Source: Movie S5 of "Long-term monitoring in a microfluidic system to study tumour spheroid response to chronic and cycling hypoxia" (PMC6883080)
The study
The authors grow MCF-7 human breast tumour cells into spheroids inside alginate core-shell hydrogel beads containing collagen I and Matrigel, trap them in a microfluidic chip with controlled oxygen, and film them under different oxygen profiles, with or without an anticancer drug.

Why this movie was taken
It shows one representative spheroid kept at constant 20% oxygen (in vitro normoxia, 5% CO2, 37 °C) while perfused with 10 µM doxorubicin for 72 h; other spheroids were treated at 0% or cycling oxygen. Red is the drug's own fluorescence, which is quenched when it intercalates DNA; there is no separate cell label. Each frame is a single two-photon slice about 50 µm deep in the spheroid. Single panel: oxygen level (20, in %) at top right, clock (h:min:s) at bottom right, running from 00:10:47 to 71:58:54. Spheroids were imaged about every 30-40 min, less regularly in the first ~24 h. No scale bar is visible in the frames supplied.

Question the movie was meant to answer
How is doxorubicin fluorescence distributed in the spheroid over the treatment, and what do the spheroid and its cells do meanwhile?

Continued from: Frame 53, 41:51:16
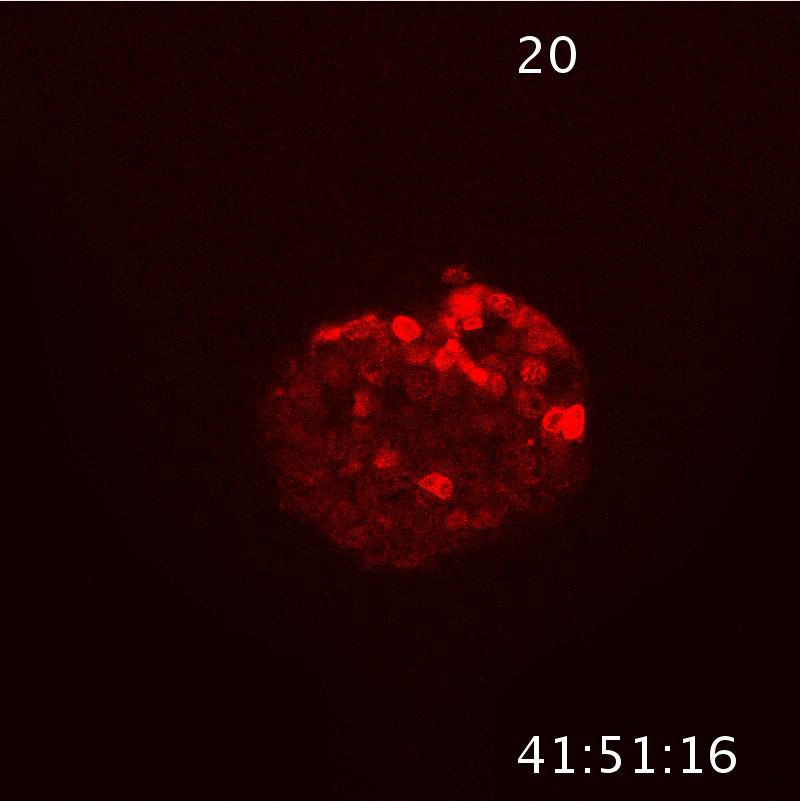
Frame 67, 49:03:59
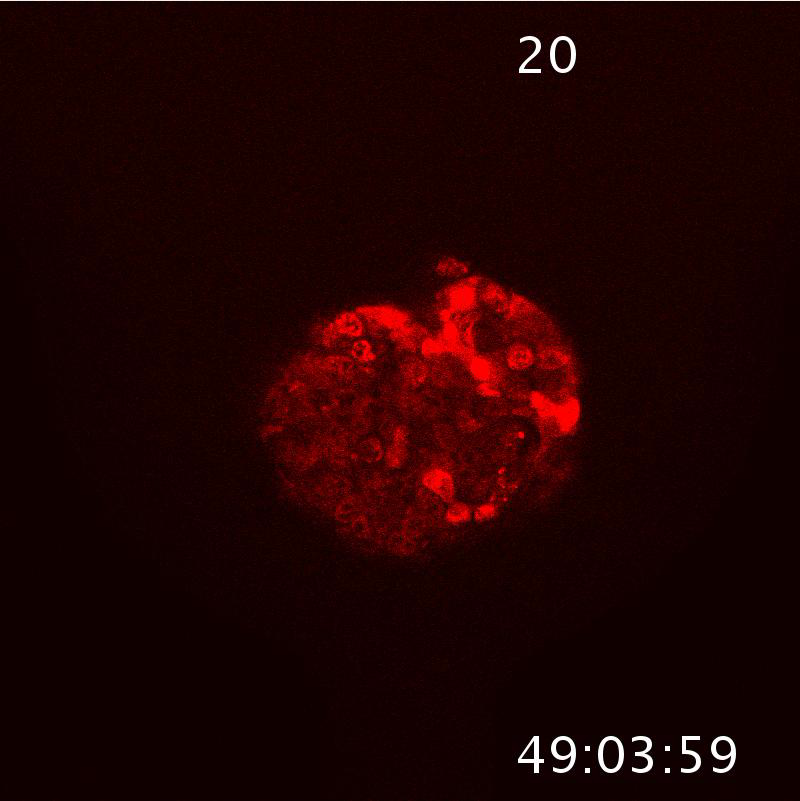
Doxorubicin-rich, probably dying cells are merging into larger groups around the notch, and a new site of damage appears deeper in the spheroid. At the flank, the ring beside the saturated body fills and becomes indistinguishable from it by about 43 h, supporting the ring-to-solid sequence. The chain along the notch thickens, and by 48 h drug-rich material encroaches on the dark cavity. On the opposite shoulder, the oval cell disappears into a bright band, while two rings with coarse inner strands sharpen beneath it, probably nuclei with disrupted chromatin.

The angular cell loses its internal detail and becomes nearly uniform by 48 h. From 46.5 h, small bodies and then a trail of granules appear between it and the flank, with a dark crescent opening nearby by 49 h. These could be apoptotic fragments beside a gap left by dying cells, though drug-loaded lysosomes or a tilted slice are possible. Another compact body fades after 45.5 h, so not every bright body persists in this plane.

The lip clump stays nearby, so it is probably tethered or gel-trapped. The spheroid keeps its width.

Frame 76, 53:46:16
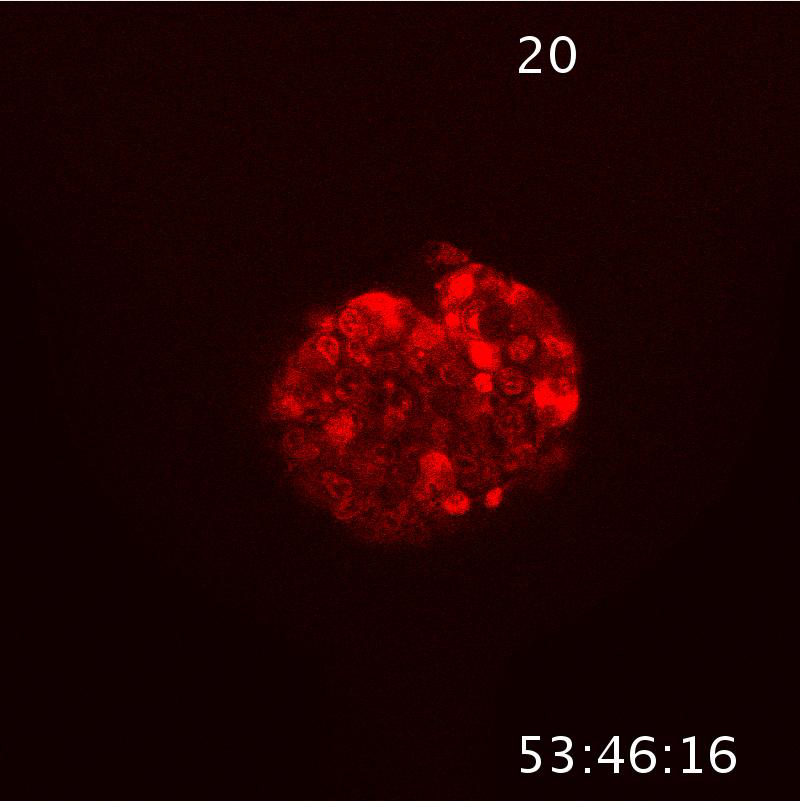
Doxorubicin is now visible inside individual cells across most of the section, including the tissue far from the notch that had stayed dim. From about 51 h, rings with coarse inner strands appear through the middle and opposite side, while the saturated flank body and lower-margin pair stay in place. Rising drug load with disrupted chromatin would explain this, although small focal changes probably sharpen some rings.

In the middle, a diffuse patch becomes a row of structured bodies by 51 h and leaves one compact ring at 52 h, which then fades. This could be a cell breaking up, but passage through the slice is equally possible. The dark crescent gives way to a large ring with inner strands from about 50.5 h, so it was probably part of a cell rather than the gap I suggested. The granules beside it dwindle by 53 h, perhaps cleared or out of plane.

Along the notch, the chain resolves into separate, compact bodies, so its earlier merging was partly overlap. The spheroid remains cohesive.

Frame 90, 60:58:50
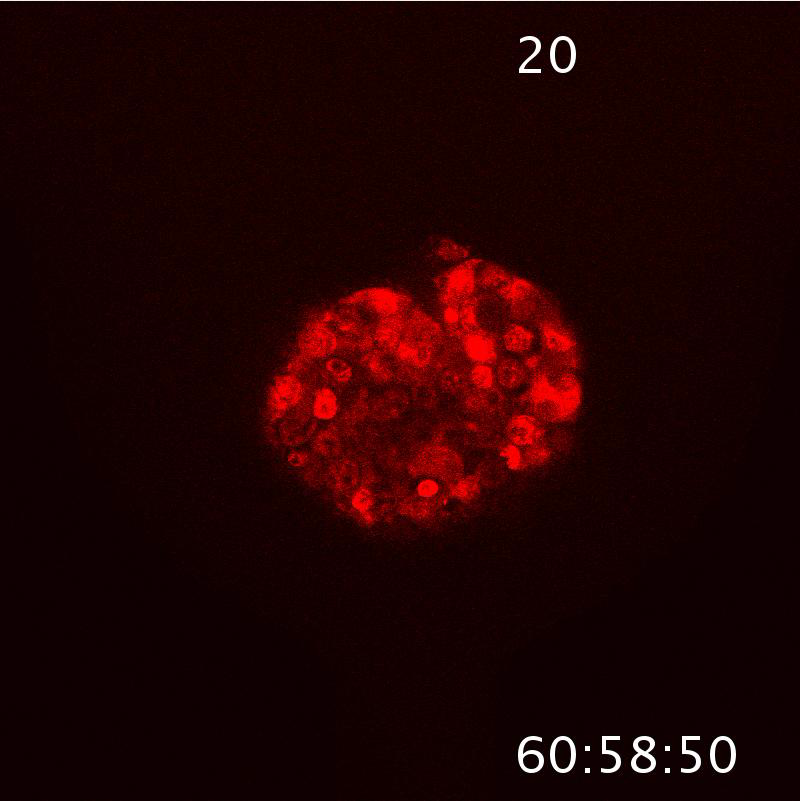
Cells far from the notch are now becoming drug-filled, so the likely deaths are spreading around the spheroid's outer shell. On that side a diffuse patch, already brightening at the start, is bright by 54 h and condenses into a compact, nearly solid body by about 57 h. This is probably a dying cell shrinking around condensed, doxorubicin-saturated chromatin, although a dim centre shows again near 60 h. At the lower margin, another compact body appears by 56 h and shows a dark crescent beside it from about 58 h, which could be shrinkage away from neighbours or a cell inside a vacuole. Below the saturated flank, a ring with coarse strands intensifies from 56 h, as earlier rings did before filling.

A bright speck in a dark cavity moves sideways by about one nuclear diameter between 54 and 58 h and then partly back, while its neighbours keep their places. It is probably a fragment or small cell moving inside the cavity, and it fades after 58 h. The large, uniform lower-middle cell fades to a faint disc, so it either leaks drug or leaves the slice; it was not the fixed remnant I proposed. The deep middle loses its rings and stays dim, perhaps through structural breakdown or focus. Width and cohesion persist.

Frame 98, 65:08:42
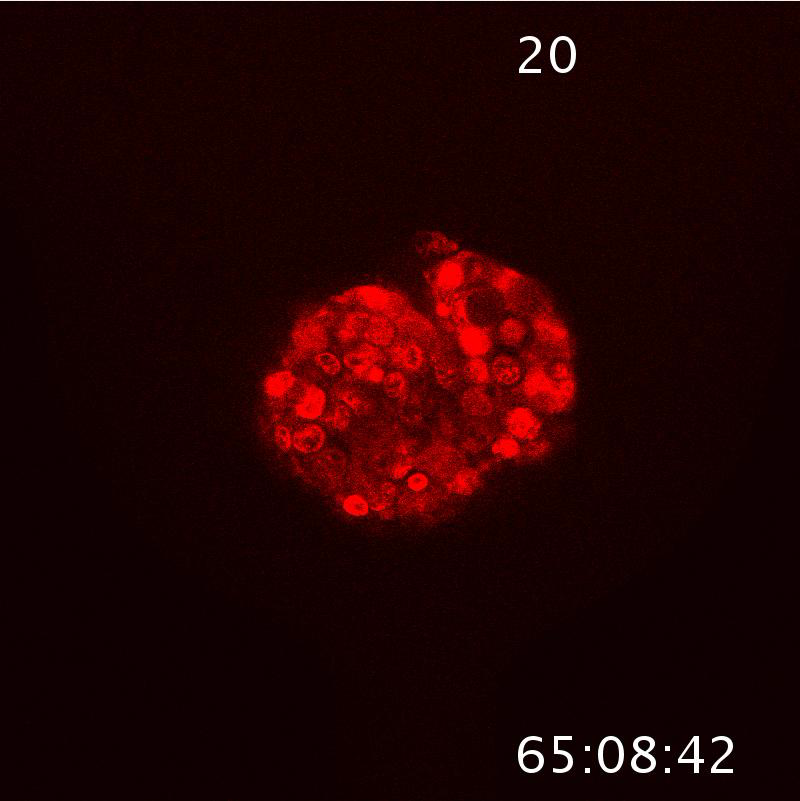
Doxorubicin-filled cells keep accumulating around the outer shell, and ring-to-solid conversion now occurs at several sites. Below the saturated flank, the coarse-stranded ring fills to a nearly solid body by 65 h, while its fan-shaped neighbour becomes compact. On the far side, a grainy marginal patch condenses into a smooth body by about 63 h, and a lower-margin cell does so by 61.5 h. These are probably dying cells whose shrinking chromatin is saturated with drug.

Other cells appear to be at earlier stages: two rings sharpen near the far margin from 62.5 h, and more appear between it and the notch from 63 h, one bordering the dim middle. Structural breakdown is therefore less likely than focus to explain the earlier loss of rings there, although the deepest tissue stays dim.

The other lower-margin body stays compact and almost solid, with a small dim centre. Its dark crescent is strong until about 63.5 h and then weakens, so the gap beside it does not simply widen with time. Width and cohesion persist.

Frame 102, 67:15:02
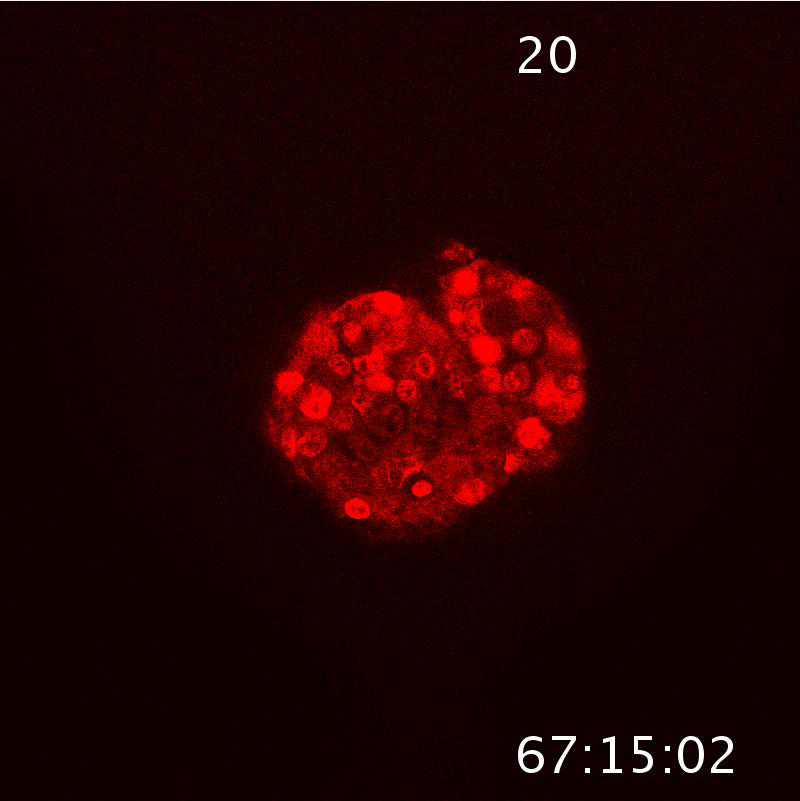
Some doxorubicin-loaded cells appear to shrink away from their neighbours. The compact lower-margin body keeps its brightness over the two hours, and from about 66 h the dark crescent that had faded beside it is distinct again. A second compact body with a dark edge appears in the tissue between the notch and the far side by 66 h and stays. Dying cells condensing and pulling free of their junctions would explain both gaps, although a cell inside a vacuole remains possible, and a crescent that fades and returns may depend partly on the slice.

The response still varies. The solid body below the saturated flank persists, but its compact neighbour dwindles to a sliver by 67 h, through fragmentation or leaving the slice. The two far-margin rings lose contrast rather than becoming solid. In the deep middle, a large, dim ringed profile emerges at the end, so organised cell structure probably remains there, weakly marked by drug. Width and cohesion persist.

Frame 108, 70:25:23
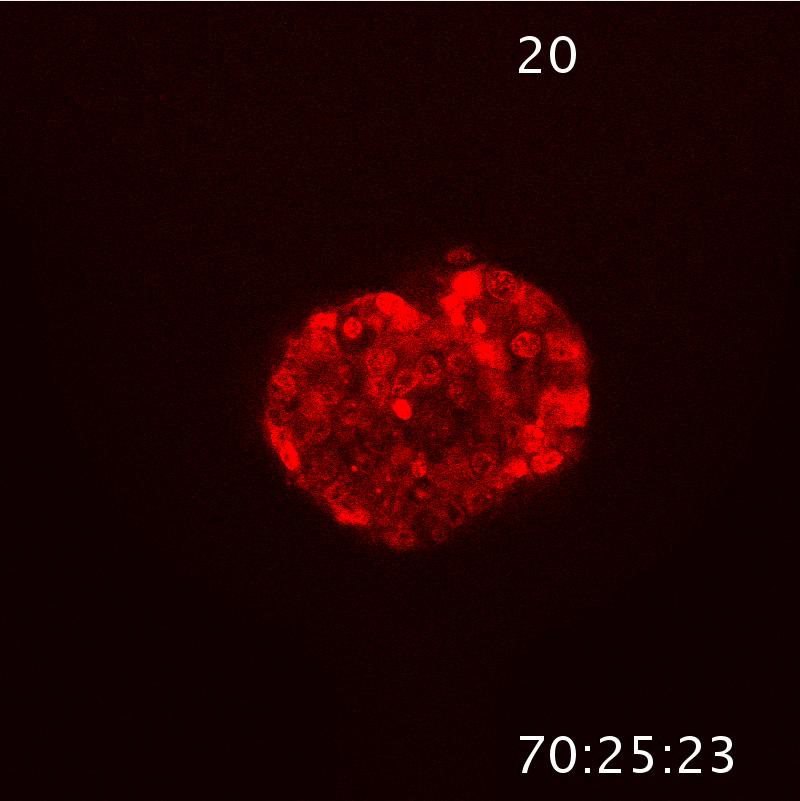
Doxorubicin-filled bodies now occur in the deep middle as well as the outer shell, but much of this interval is probably a shifting slice. Between 69 h 22 min and 69 h 54 min, a solid, brilliant body appears in the dim middle and remains. A dying cell could condense this quickly, but over the same period the two far-side bodies fade, the solid body below the flank becomes a grainy group and the lower-margin crescent body nearly disappears. Losses at such separate sites fit passage out of focus better than simultaneous break-up.

Two cells stay in place and sharpen: one between notch and flank gains bright inner strands from 68 h 18 min, and the compact body between notch and far side becomes a ring with a nearly complete dark halo. The strands favour drug-loaded nuclei, so the halos I read as shrinkage could instead be drug-poor cytoplasm, or vacuoles. The notch looks shallower, but the spheroid keeps its width and cohesion.

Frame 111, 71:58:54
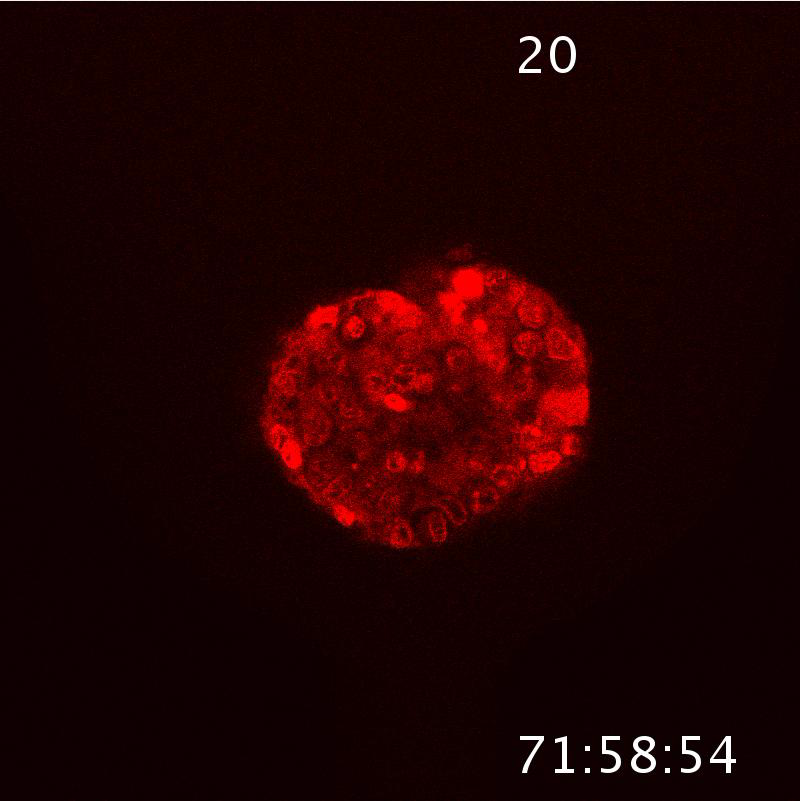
At the end of three days, the spheroid is a cohesive mass of unevenly doxorubicin-loaded cells. Drug-filled, probably dying cells remain concentrated around the notch, its shoulder and the saturated flank, while the lower margin is on average no brighter than the middle; quenching means dim is not drug-free. From 70 h 57 min, a row of rings and elongated profiles with inner strands sharpens along that lower margin, showing that many outer cells keep organised internal structure. Their joint appearance, as the coarse-stranded ring beside the notch fades, fits a slight change of slice better than synchronous loading.

The brilliant deep body persists, flattening or tilting beneath a group of rings that crowd together, so it is a retained cell or remnant rather than a passing flicker. The haloed cell's dark surround narrows somewhat by the end, which argues against steady shrinkage from its neighbours. The spheroid's width is nearly unchanged: drug accumulation and probable scattered deaths have not dismantled it, but without a viability marker the surviving fraction is unknown.

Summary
This avascular MCF-7 spheroid receives doxorubicin by diffusion through its gel and surface. Drug then enters cells and binds DNA, which quenches its fluorescence, so brightness does not equal total drug.

Until 36 minutes no drug was visible around the spheroid, whose faint spots were probably autofluorescence. By 87 minutes the gel was bright, the margin was loading and the interior was dark. By 9 h 21 min, after an unfilmed gap, the tissue was about twice as bright as the gel, although a few compact bodies, mostly around the marginal cluster, were far brighter. Tissue signal was then flat until about 20 h and roughly doubled or more by 65 h, while the gel's fell to about half its peak. The authors' two companion movies show the same gel decline, so a shared change in drug supply or detection is likely, and higher gain cannot explain the tissue's rise.

From 26-31 h many cells showed as rings with inner strands, probably nuclei. From about 32 h, individual rings or patches around the notch became solid bodies, probably dying, drug-saturated cells. Similar changes reached the far margin by 54-65 h.

At 72 h the spheroid was still cohesive, with many organised ring-shaped profiles. Its section varied by about 10%, smallest at 22-36 h, and was not smaller at the end; these changes follow shifts in slice.

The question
The movie answers partly. Doxorubicin fluorescence starts at the margin (87 minutes), becomes weak and patchy through the tissue (9-14 h), then varies strongly between cells (31 h onward). It ends strongest around the notch, its shoulder and the neighbouring flank, and weakest in the middle and lower margin (72 h). The spheroid stays in one piece, without clear growth, collapse or major shedding. Some cells change from rings to solid, bright bodies (32-38 and 54-65 h), probably as they die. The authors report cell migration; here most bodies that can be followed shift by less than a nuclear diameter, and only a speck in a cavity clearly moves past its neighbours (54-58 h).

Quenching means dim areas may still contain drug, and light from the middle crosses more tissue. One drifting slice and no viability or nuclear label leave true penetration, deaths and size change unresolved. In the cycling-oxygen movie, ringed nuclei already show at 9.5 h, but one spheroid per condition cannot establish an oxygen effect.

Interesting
Ring-to-solid conversion, one cell at a time. Rings with coarse strands are probably nuclei, as sensitive MCF-7 cells hold most doxorubicin fluorescence there (PMC3645747, PMC1968747); their chromatin may condense as DNA sites saturate and membranes fail. I am moderately sure of the sequence in a few cells, such as the flank pair where one nucleus fills beside an unchanged neighbour. Other cells switch between forms as the slice shifts (37-39 h). A far-red nuclear label, a caspase reporter and a membrane-impermeant dye, with lifetime imaging to separate bound from free drug, would test the cause.

Damage seems to start beside the notch and reach the far margin much later: brilliant tissue there goes from under 1% of the area at 52 h to about 20% at 65 h. Pre-existing damage, local drug access or differences in efflux or cell cycle could explain this. My confidence is moderate, since the slice shifts. Volume imaging of several spheroids, with untreated controls, a viability dye before drug and efflux inhibitors, would separate these.

Some bright bodies have dark crescents or halos (58-72 h), and one crescent fades and returns. They could be dying cells pulling free, cells engulfed by others, or nuclei in drug-poor cytoplasm. My confidence in any one is low. Membrane and E-cadherin labels with z-stacks would distinguish them.

